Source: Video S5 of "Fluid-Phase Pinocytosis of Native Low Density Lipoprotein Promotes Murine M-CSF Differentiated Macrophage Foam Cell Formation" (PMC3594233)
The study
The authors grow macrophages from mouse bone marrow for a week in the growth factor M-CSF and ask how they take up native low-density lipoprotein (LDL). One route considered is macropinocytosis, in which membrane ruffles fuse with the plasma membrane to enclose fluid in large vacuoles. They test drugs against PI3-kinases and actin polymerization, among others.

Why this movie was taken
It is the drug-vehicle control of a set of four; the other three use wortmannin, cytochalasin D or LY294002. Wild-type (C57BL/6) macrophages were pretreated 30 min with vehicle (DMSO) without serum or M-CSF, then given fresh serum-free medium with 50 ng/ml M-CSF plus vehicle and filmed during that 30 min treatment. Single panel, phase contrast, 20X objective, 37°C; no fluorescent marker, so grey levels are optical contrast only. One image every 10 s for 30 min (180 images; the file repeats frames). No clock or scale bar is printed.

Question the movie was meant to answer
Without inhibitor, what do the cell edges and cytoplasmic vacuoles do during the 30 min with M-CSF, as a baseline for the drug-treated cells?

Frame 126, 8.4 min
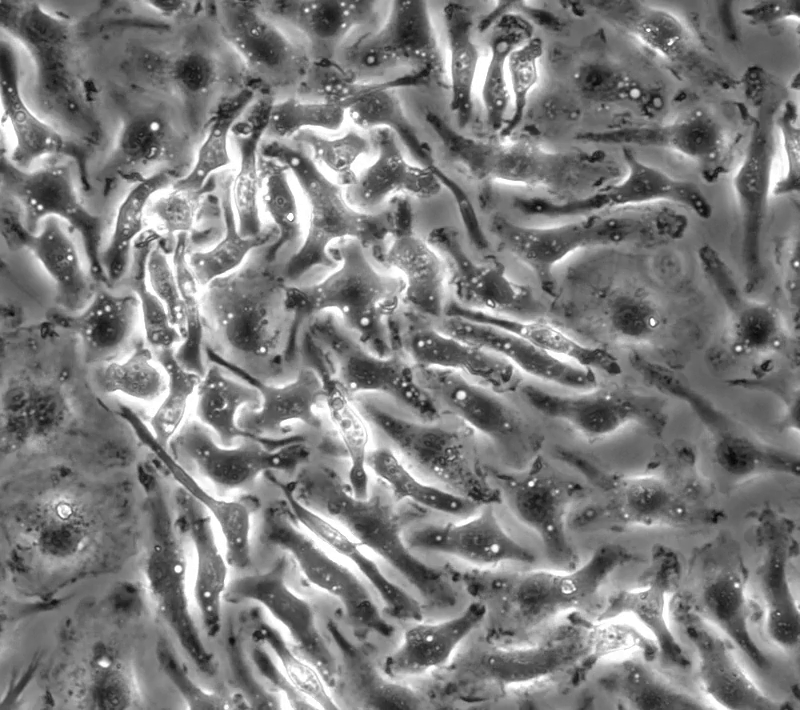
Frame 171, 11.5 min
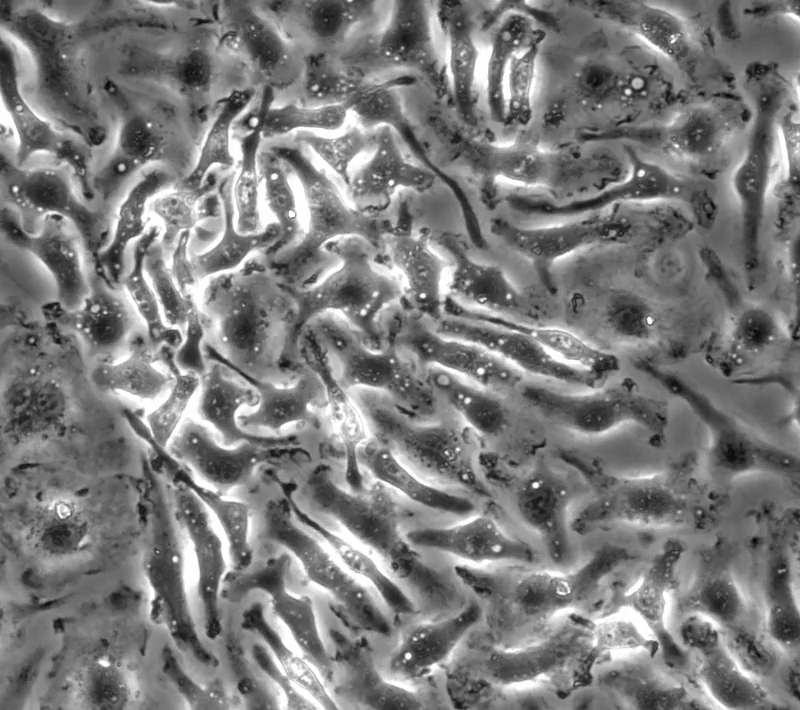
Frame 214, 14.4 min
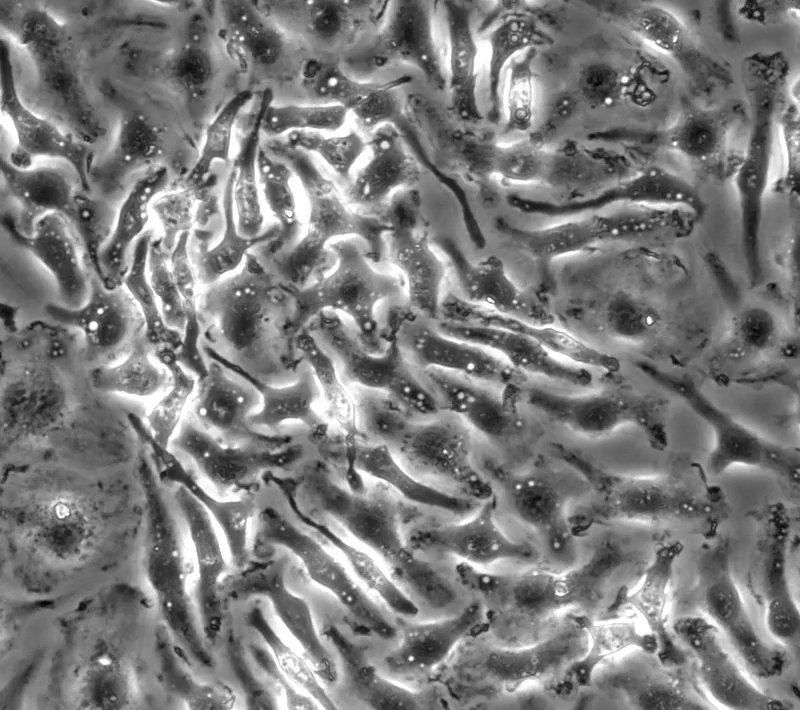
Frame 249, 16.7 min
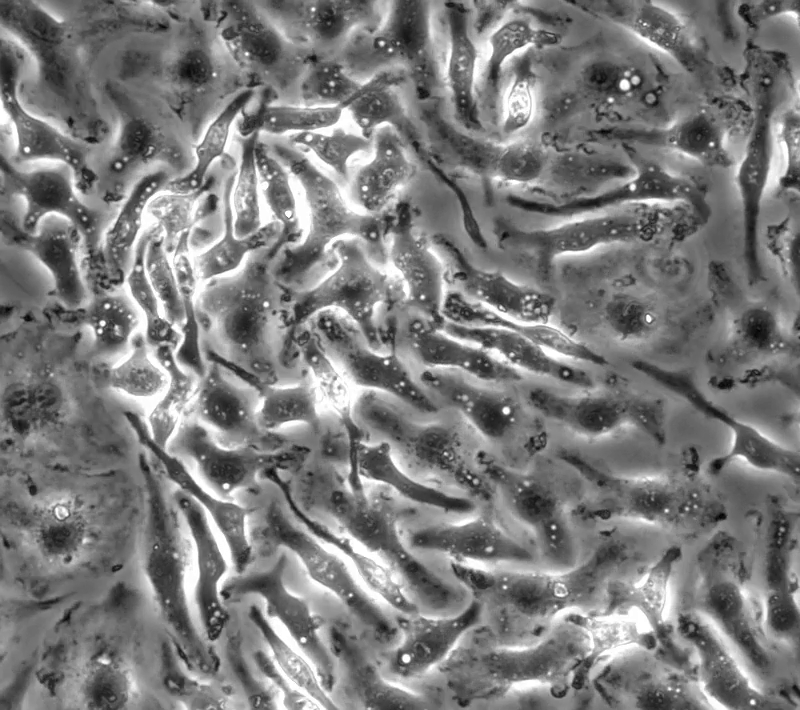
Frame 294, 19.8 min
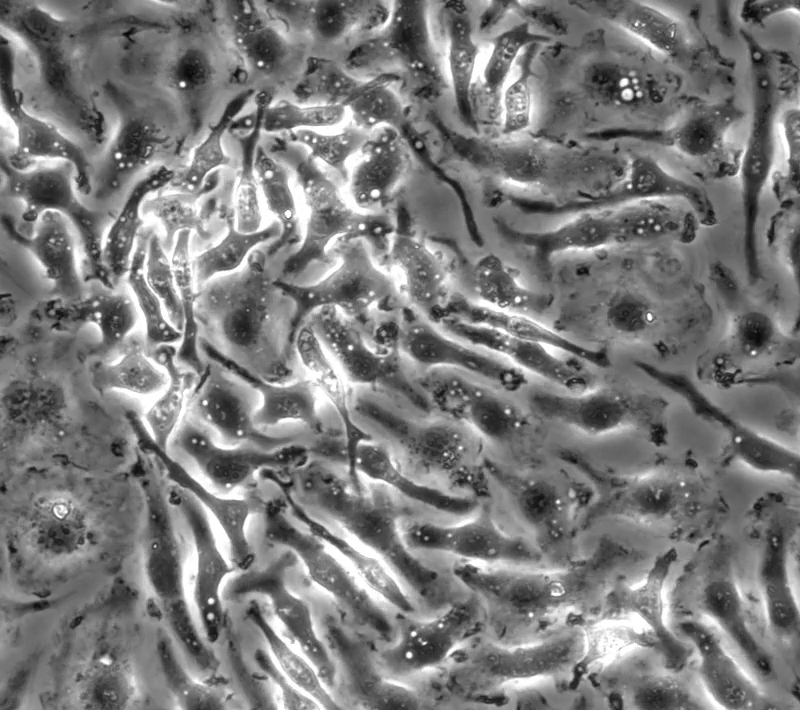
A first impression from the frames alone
One flank is reused for large macropinosomes about every four minutes, then stops. Seen: this cell forms its largest vacuoles near 6.6, 11.1, 15.0, 18.7 and 22.4 min, mostly from folds on one flank, with smaller ones between. It shows no comparable vacuole up to 30.0 min, although folds still rise there and at a new peripheral site. Known: M-CSF drives PI3-kinase/Rac-dependent ruffling, but the background does not predict a fixed site or a recurrence time. Inference: a local excitable signalling patch with a refractory period, or locally recycled membrane, could pace the rounds and later be depleted. One cell and five events cannot prove periodicity.

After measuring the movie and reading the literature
One macrophage flank repeatedly builds unusually large drinking vacuoles
In one flat macrophage the same side next to the nucleus made all five of its biggest fluid-filled vacuoles, 3.3 to 4.5 minutes apart, but at least three of the five got big because smaller vacuoles merged, and we could not show that any timer paces them.

What is missing comes first: phase contrast has no PIP3, actin or fluid marker, so no mechanism was tested, and the evidence is five events in one cell.

Macrophages fed M-CSF drink by raising folds that close into vacuoles. Does one broad cell at the top right reuse one flank on a timer and then stop?

The sighting holds. After removing repeated frames and correcting drift, the five largest vacuoles are born at 6.7, 11.2, 15.3, 19.0 and 22.3 min, five of five on the right flank. They are five of the six top-size detections in this movie. Smaller vacuoles favour the flank less: 10 to 2 and 13 to 6 at two size cuts, or 7 to 2 and 10 to 6 without probable re-detections.

The timer is not established. Five random times would seldom be this even (P 0.0005 to 0.007), but the cell and size cut were picked after looking. Including intermediate vacuoles removes the rhythm (CV 0.51). Flank folds recur only weakly near 3.3-4.3 min (uncorrected P 0.015). Across the field this movie shows no more recurrence than the wortmannin movie, though S1 shows more and the test was not validated on this flank.

Size has a visible explanation in three of five rounds: separate young vacuoles touch, form a dumbbell and round up within tens of seconds. Two rounds are unresolved. Only one of five large vacuoles viewed in other cells of this movie clearly merged, so I claim merging for this cell alone. Where it happens, the giant vacuole marks a merger and does not directly time an uptake cycle.

The stop is not established: the last gap is expected by chance with P=0.23, and folds keep rising.

Three other M-CSF movies show large vacuoles and loose site reuse (three S3 sites with three detections each, unchecked by eye, gaps of 5.6-12.9 min), but none gave four events at one site. The same detector finds none with wortmannin.

The source passages read, and Figures 1 and 4, do not report site, timing or merging. The nearest opened paper shows fibroblast ruffles reappearing at one place every 5-6 min; another shows one macrophage ruffle area making several macropinosomes. This is probably a macrophage case of known behaviour.

Best reading: a persistently active flank makes bursts, some of which coalesce (about 65%); a local excitable timer remains possible (about 20%). Timing closures separately from fusions in many flat cells would decide.

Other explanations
1. Local excitable patch with a refractory time (the reader's). For: tight intervals; fold-area autocorrelation 0.22 at 3.3-4.3 min, uncorrected P=0.015. Against: folds and intermediate vacuoles occur between rounds; in S5 only 5.9% of active tiles show excess recurrence at that lag, against 7.1% under wortmannin and 5% expected. S1 at 12.4% goes the other way, without a peak in its mean autocorrelation. PIP3/actin imaging not possible here. About 20%.
2. Chance run picked from many cells and size cuts. For: one cell, five events, CV 0.51 with intermediate vacuoles, no copy elsewhere. Against: P 0.0005-0.007 before any look-elsewhere penalty. It is compatible with the best explanation, which makes no claim of a timer.
3. Membrane depletion ends the series. For: no large vacuole after 22.4 min. Against: P=0.23 for that gap, folds continue; no membrane marker, so untested. About 5%.
4. Artefact of drift, focus, repeated frames or halos. Drift and repeats removed, all five events seen directly. About 2%.

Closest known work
Nearest: PMC4289068 (passages opened). Circular dorsal ruffles on fibroblasts reappear periodically at the same position between nucleus and cell edge, typically every 5-6 min and as fast as 1 min, read as an active medium. Same: fixed site by the nucleus, minute-scale recurrence. Left as new: one M-CSF macrophage, with the giant vacuole of 3 of 5 rounds made by merger.
PMC5902610 (passages opened): RAB35-expressing fibroblasts form recurrent ruffles in one place about every 20 min, PI3K-dependent; vacuoles form after ruffle closure. Differs in cell type and interval.
PMC8355319 (passages opened): in macrophages a single ruffle area frequently produces multiple macropinosomes. Same as the bursts here; no recurrence time in the passages read.
PMC4310286 (passages opened): M-CSF ruffle-to-cup sequence in macrophages; no recurrence in the passages read.
Abstract openings only: PMC2726762, PMC514490, PMC7616836, PMC5813501. Rabankyrin-5 (PMC514490) links endosome fusion and macropinosomes; fusion of young macropinosomes was not found described in the passages opened, but the search was shallow.

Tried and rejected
A first blob detector on unregistered frames locked onto halos; an unregistered fold count mixed drift with signal. Both dropped.
Tile search for recurrence at 3.3-4.3 min: P<.05 in 5.9% (S5), 12.4% (S1), 4.7% (S9) and 7.1% (wortmannin) of tiles. It was not checked that this test flags the target flank, so its negative is weak; the S1 excess is unexplained.
Depletion after 22 min not supported (P=0.23).
Detector controls: it finds the five visible giants and 0 in wortmannin. Some hits are false, such as a halo near 110,670 in S5, so totals elsewhere (S1 36, S3 42, S9 10) are approximate. S3 gave 202 'distinct' frames, probably blended, so its times are approximate.

